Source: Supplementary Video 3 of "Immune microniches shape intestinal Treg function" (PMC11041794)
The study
The authors colonise mice with the gut bacterium Helicobacter hepaticus, transfer in naive T cells whose receptor (TCRHh) recognises it, and follow these cells in different parts of the gut.

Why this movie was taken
To watch the transferred cells in the lamina propria (the tissue under the gut lining) of the caecum in a living, anaesthetised mouse, by two-photon microscopy through a suction window. Donor T cells carry CD2-DsRed (red) and an Il10-GFP reporter, so a donor cell expressing IL-10 is both red and green. The host is a Foxp3-GFP mouse, so its own regulatory T cells are green only. The movie opens with a title card, then shows a single view. Coloured lines appear to be computed cell tracks; their colour code is not explained. Videos were drift-corrected. Scale bar 20 µm. A clock is printed at lower right (0:00:30.187 in the last usable frame), but the frame interval is not stated and the clip may repeat.

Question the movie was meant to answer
How do IL-10-expressing donor T cells behave over time in the lamina propria?

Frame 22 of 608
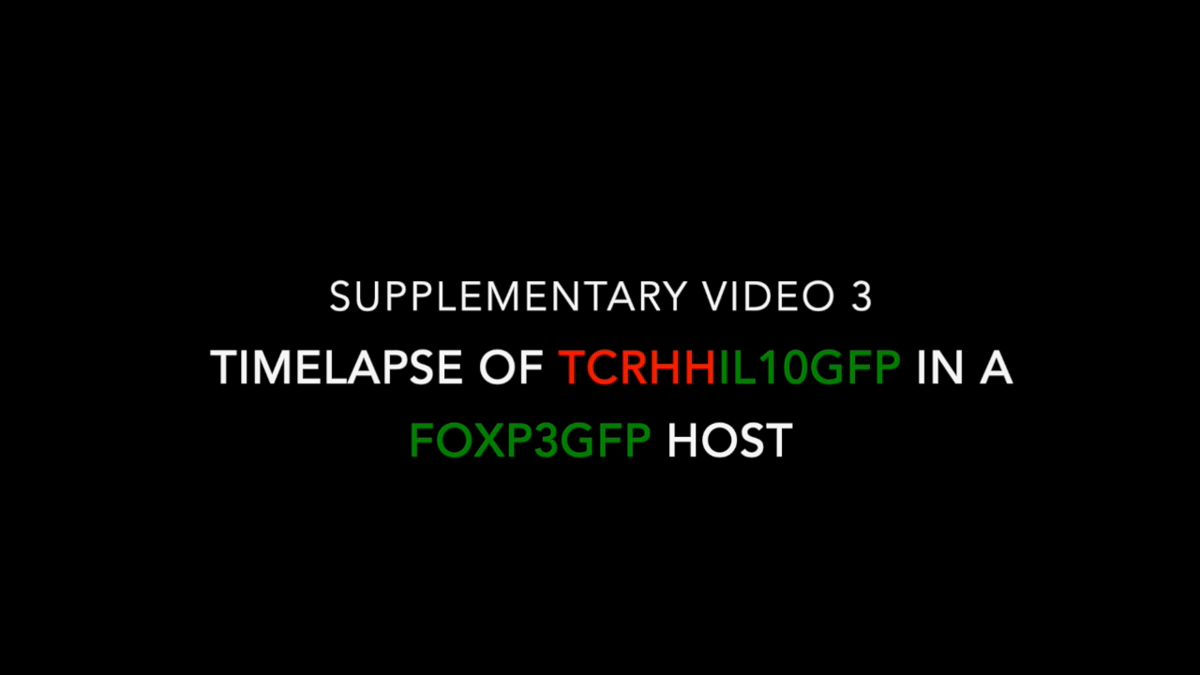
The caecal lamina propria is a loose connective tissue packed between the crypts, where T cells crawl among macrophages and dendritic cells that sample the gut contents across a single epithelial layer. Helicobacter hepaticus lives in the overlying mucus. In healthy mice, earlier work shows that naive T cells recognising it are primed by antigen-presenting cells and many become Foxp3+ regulatory T cells; their IL-10 keeps macrophages from answering the bacterium with inflammation.

Here the markers separate the players. CD2-DsRed identifies every transferred TCRHh cell, and Il10-GFP in the same cell reports that it has switched on the Il10 gene, though not that it is secreting the cytokine. GFP without DsRed marks a host regulatory T cell of unknown specificity. Donor Foxp3 is not reported.

The experiment asks how IL-10-expressing cells move. Lingering or repeated returns to one place would suit local contact with antigen-presenting cells, whereas long, straight paths would suit patrolling. Those presenting cells carry no label here, so contact with them could only be inferred.

The state of the tissue cannot yet be judged: this frame is the title card, naming TCRHh Il10-GFP cells in a Foxp3-GFP host, and no cells are visible.

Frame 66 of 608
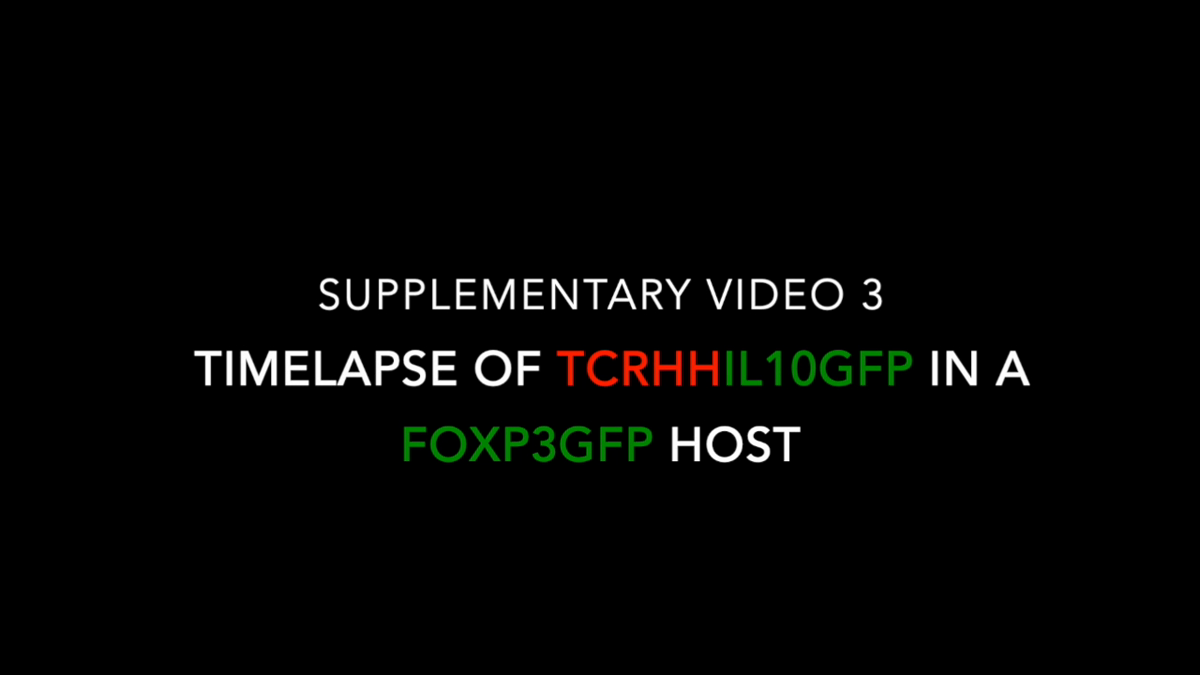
The T cells and their tissue are still out of view: the title card persists through this interval, so nothing can yet be said about how donor or host cells behave, and this stretch counts as no observation time.

One point of biology will matter once cells appear. GFP is a stable protein that generally outlasts the transcription that made it by hours, whereas T cells in other tissues crawl several micrometres per minute. A donor cell carrying both DsRed and GFP may therefore have switched on Il10 well before imaging and somewhere else, so where it is found need not be where it received the signal. For the same reason, a donor cell that gains or loses GFP within a short recording would more probably be moving through the imaging depth than changing Il10 expression.

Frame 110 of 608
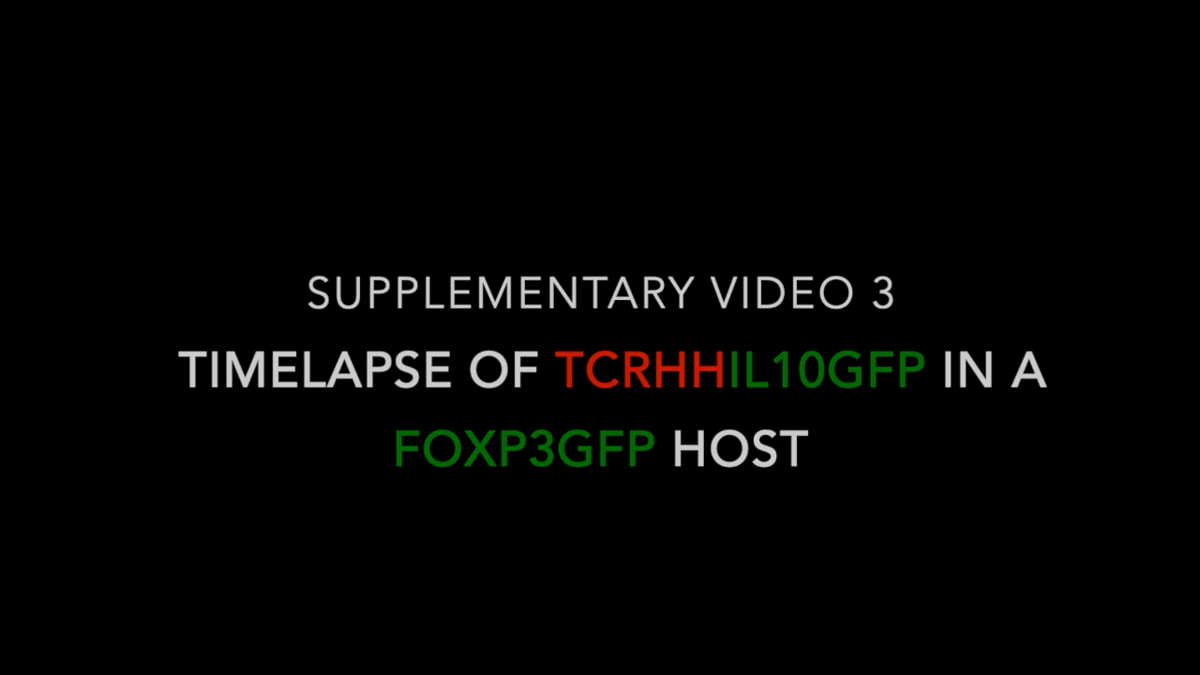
No donor or host T cell has come into view yet: the title card is only beginning to fade, so this interval says nothing about the tissue.

When the lamina propria appears, the host regulatory T cells will provide a useful internal comparison, because they crawl through the same matrix, under the same suction and blood supply, as the donor cells. If both populations are slow, the cause could be the tissue or the preparation. If donor cells carrying DsRed and GFP linger while host cells with GFP alone move freely nearby, something specific to the donor cells would be more likely, perhaps recognition of Helicobacter antigen on presenting cells. Even that would be indirect evidence, since the host cells' receptors are unknown and some may recognise the same bacterium.

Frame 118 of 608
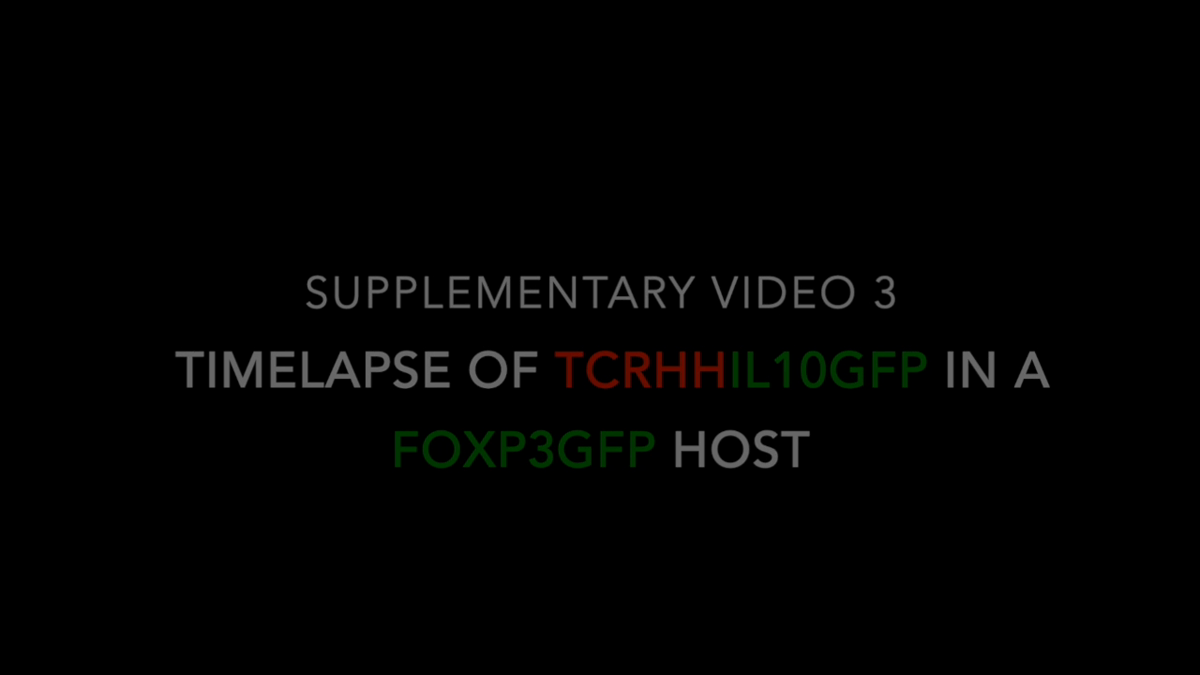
The donor and host T cells are still out of view: only the title card fades over this interval, so the dimming says nothing about DsRed or GFP in any cell, and the lamina propria has yet to be observed.

When cells do appear, their shape will be a second clue alongside their paths. In other tissues, a crawling T cell is usually elongated, with actin pushing out the front and myosin squeezing the rear, whereas a T cell that recognises antigen tends to round up or flatten against the presenting cell as calcium signalling suppresses its motility. A donor cell that stays in place while still extending and retracting protrusions would therefore probably be probing its surroundings or a neighbour, while a rounded, still cell could be engaged with antigen, resting or damaged; shape alone would not separate these.

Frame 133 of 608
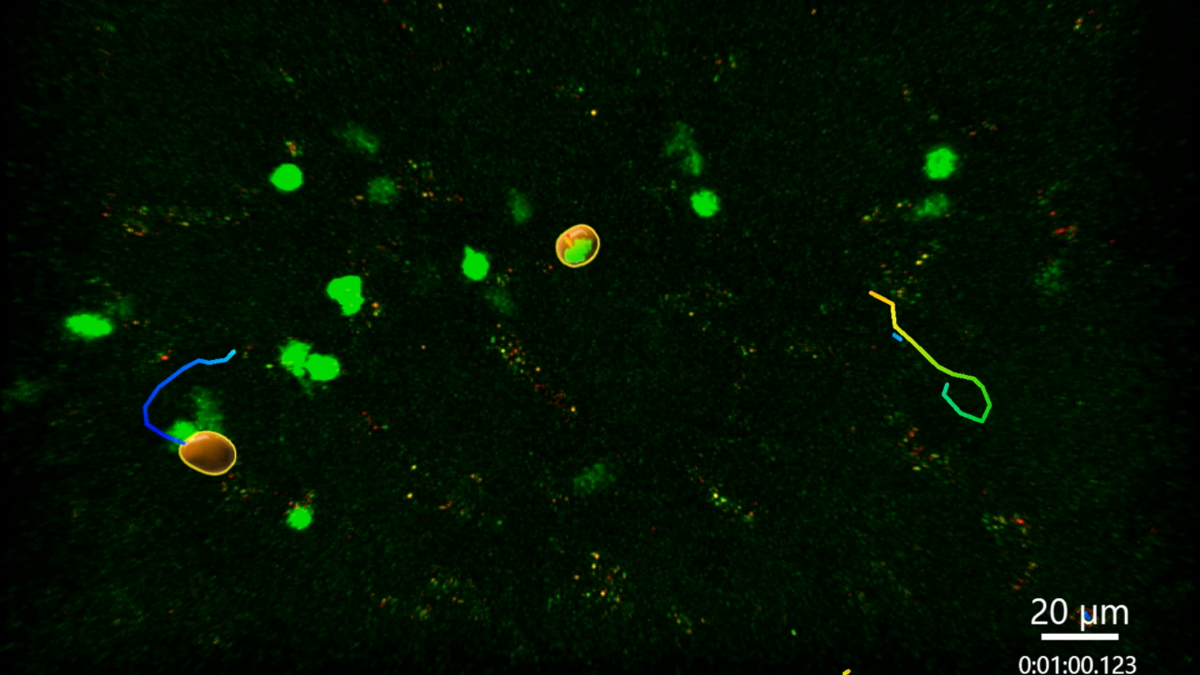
The lamina propria is now in view, and the donor T cells are active but local, remodelling their bodies within the first minute. The central one pulls in a protrusion and rounds up almost in place. Bright GFP overlaps it but is centred 1–4 µm to one side, with a rim of GFP beyond its DsRed. Two cytoplasmic reporters made by one cell should fill the same body, so this may be a GFP cell pressed against the donor rather than its own Il10-GFP. The left donor, beside a GFP cell, shortens from about 19 µm and two lobes to an oval of about 13 µm as its far end retracts and its body shifts toward that neighbour. Its DsRed is continuous, so it is probably one cell, and actomyosin contraction at the rear of a crawling cell would explain the change. Only a weak GFP-channel signal follows its DsRed, which could be low Il10 expression or spill-over.

Most GFP-only cells, the presumed host regulatory T cells, change outline but hardly travel; one clump resolves into two cells that meet again. A minute is too short to call either population arrested. The tracks, already complete at time zero, show paths to come: one curved, another looping back.

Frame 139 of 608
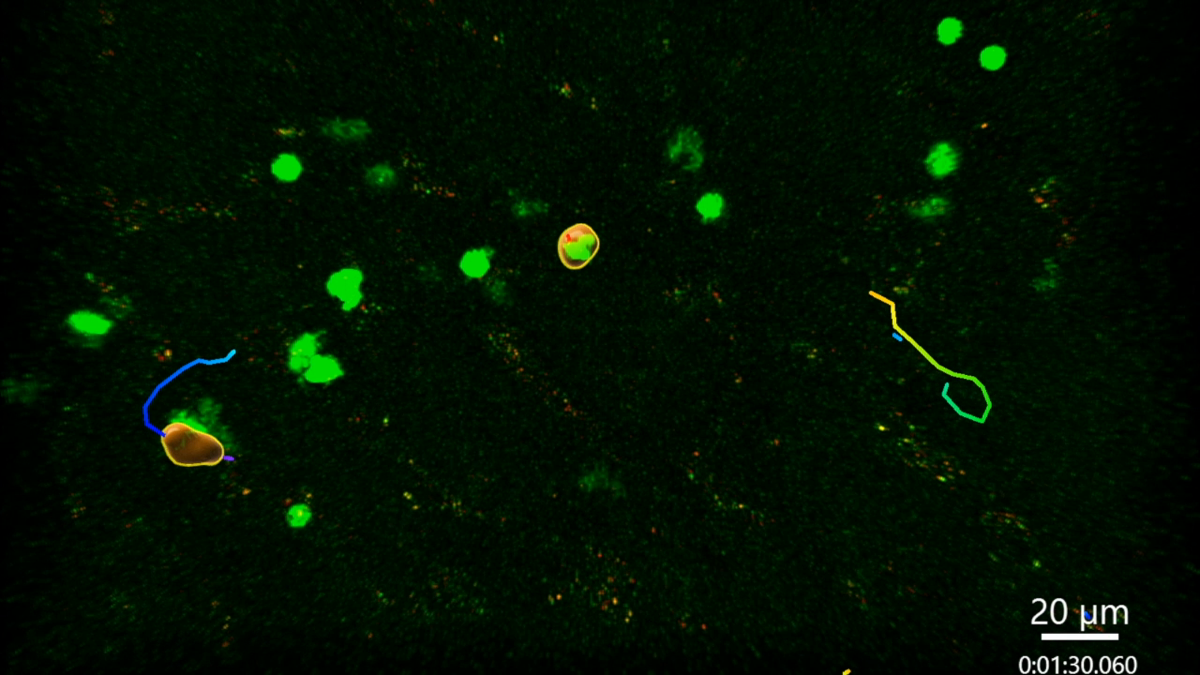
The donor T cell on the left is now crawling while the central one stays put. In 30 s the left cell moves about 4–5 µm, its front advancing further than its rear, so it stretches and bends along its GFP neighbour. The computed path continues past that neighbour, and a short segment now lies behind the cell. This fits actin pushing out the front as the rear follows, and suggests that the earlier shortening was one phase of a crawl rather than an arrest. Its GFP-channel signal stays weak apart from where it overlaps the neighbour. The central donor only adjusts its outline, perhaps held by a neighbour or simply pausing, and bright GFP now overlaps most of it, so this moment alone cannot separate its own Il10-GFP from a cell lying over it.

Nearby GFP-only cells also reshape in place: one draws in its pointed end, and the touching pair stays together. Their small displacements argue against a large tissue shift. Two round GFP-only cells have appeared at the far edge between time points, probably entering the imaged depth or arriving in blood, since switching on Foxp3-GFP would take far longer.

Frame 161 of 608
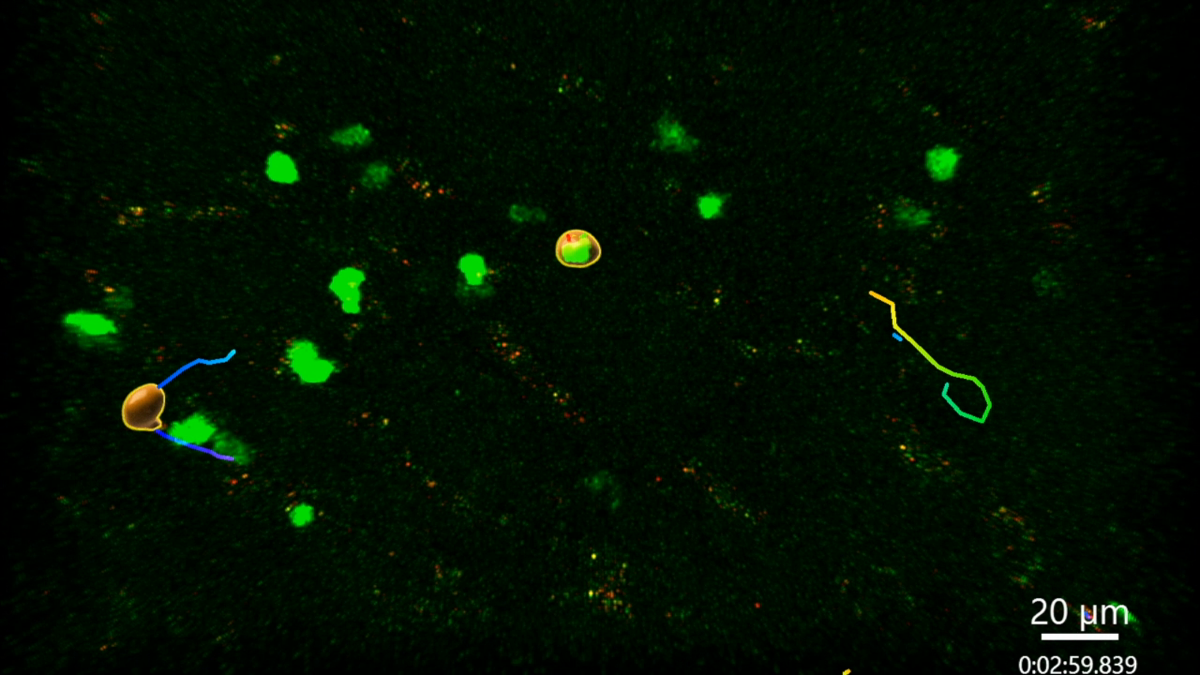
The left donor T cell is migrating briskly and has begun to turn. It covers about 16 µm in 90 s, roughly 11 µm/min, fastest in the first 30 s. It first crawls along its GFP-only neighbour, then tapers behind, and finally reorients with only a small knob trailing toward that neighbour. This fits a leading edge rebuilt in a new direction while the rear, or uropod, contracts. The neighbour barely moves, so the meeting looks like brief contact or a near pass rather than stable engagement; its apparent brightening probably reflects uncovering or a shift in depth.

The central donor extends a DsRed-rich lobe to one side by two minutes while the GFP bulges out on the opposite side, then rounds up with less than 1 µm of net shift. Lobes moving independently like this fit a donor and a separate GFP cell overlapping better than one cell holding both reporters. The nearby GFP-only cells stay largely local. With a donor cell crawling freely in the same tissue, general arrest by the preparation is unlikely, though any Il10-GFP in this cell is at most weak.

The two round GFP-only cells at the far edge are gone by the next time point. Such a short stay favours cells passing through in blood or a depth shift there over residents settling in.

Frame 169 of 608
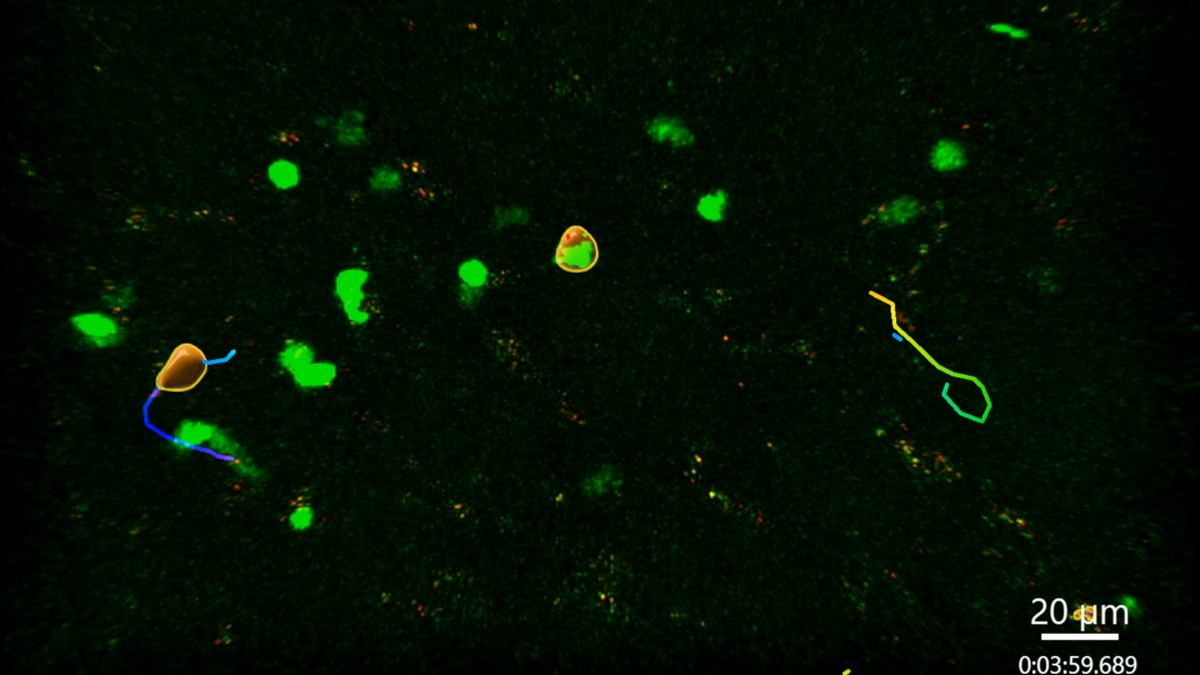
The left donor T cell has completed its turn and is crawling away from its GFP-only neighbour, which stays behind; this supports a passing encounter over stable engagement. It covers about 14 µm in this minute, a little faster in the second half, with a broad front and a tapered rear. That polarity fits actin-driven advance with the uropod drawn along behind, and turning back so soon looks more like local searching than straight patrol, though tissue structures could also have steered it. Any Il10-GFP in it remains weak.

The central donor changes from a flattened oval to a domed shape with less than 1 µm of net shift, so its actin cortex is active without producing travel. Midway, the GFP beside it puts out a lobe past one edge while the DsRed spreads the other way, again as two apposed cells would. The donor may be held by that cell or by an unlabelled partner.

Nearby GFP-only cells bend or become more lobed but remain local. By four minutes, a thin GFP-only cell appears at the far edge, probably entering the imaged volume. The donor surface drawn at the opposite margin sits on an immobile bright speck, probably autofluorescence, so it should not be counted as another T cell.

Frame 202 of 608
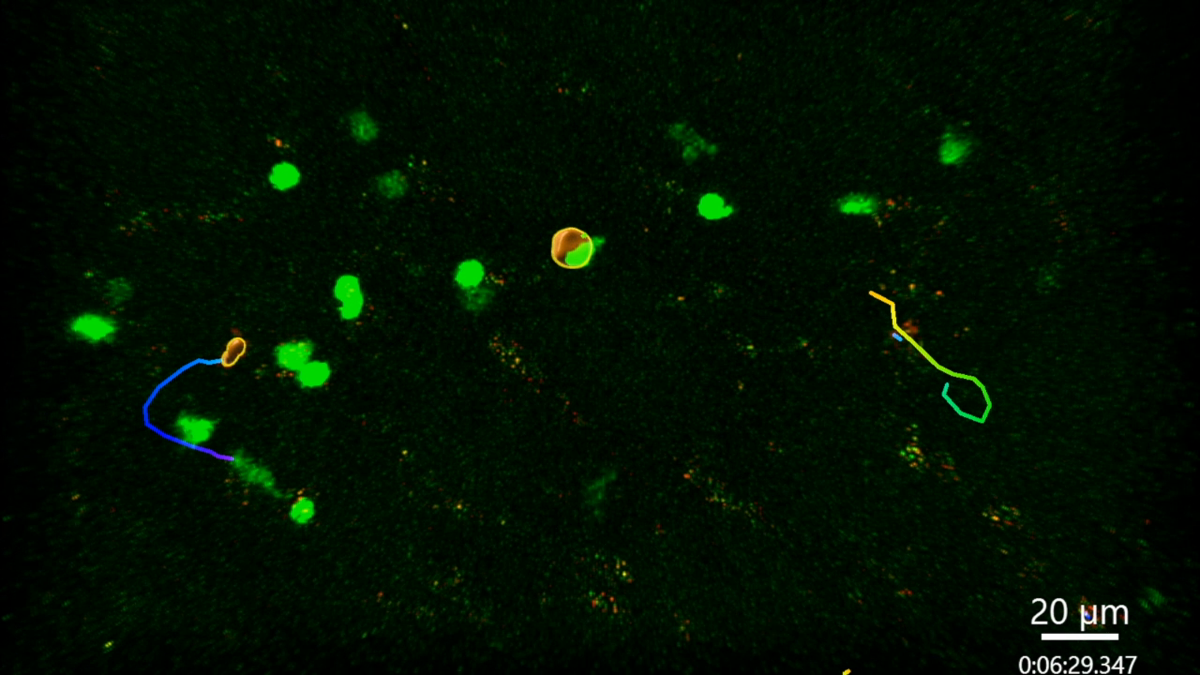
The left donor T cell slows as it completes a wide U-turn around its former GFP-only neighbour. It advances about 5 µm in the first 30 s, then 2–4 µm per step and barely 1 µm in the last, rounding on the way. Its DsRed surface then shrinks to a sliver as its path ends, so it is probably slipping out of the imaged depth rather than arresting. It nears a GFP-only pair without visible contact.

A third donor cell, at the other side, brightens out of faint DsRed and is marked at five minutes. Its DsRed then dims over about 90 s while staying within a few micrometres, so it is probably sinking toward the depth limit rather than crawling off.

The central donor ends within 1–2 µm of where it was. Its DsRed and the GFP draw apart, to centres about 3 µm apart, and the GFP now projects beyond the donor surface. An adhering host regulatory T cell therefore looks more likely than the donor's own Il10-GFP, though overlap in depth blurs the boundary.

One GFP-only cell creeps about 10 µm, so the host population is not uniformly static. The former neighbour now resolves into a compact and an elongated part, possibly two cells.

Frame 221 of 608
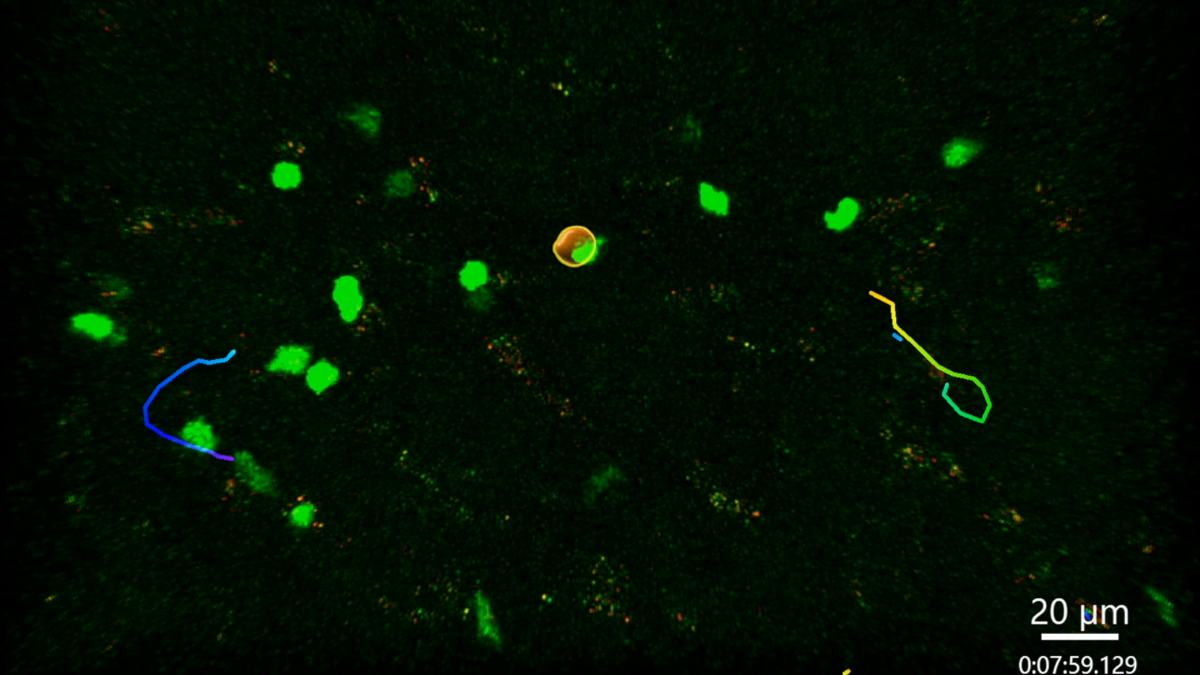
The central donor T cell is now the only marked donor in view, and it remains anchored: it stretches into an oval by 6:59, then rounds up again by 7:59 with less than 1 µm of net shift. Its cortex is still remodelling, so it looks alive but confined. The GFP draws out into a process on the side away from the DsRed, their centres 4–5 µm apart at 7:29, then comes back closer. A host regulatory T cell probing while it leans against the donor would look like this.

The left donor cell is gone by 6:59 and no GFP remains where it vanished. This fits exit from the imaged depth, but does not settle its Il10 state. The third donor has lost its computed surface yet probably not stopped: a faint DsRed patch slips about 13 µm in 90 s away from where it was marked, as a cell crawling near the depth limit would.

Among GFP-only cells, one of the touching pair extends a lobe toward 6:59, withdraws it by 7:29, and a narrow gap then opens between them, so that contact was probably loose. Another crawls about 4–5 µm while bending into a crescent. An elongated GFP-only cell emerges and advances roughly 5 µm in a minute, probably rising into the imaged volume. Host cells thus range from nearly stationary to slowly crawling.

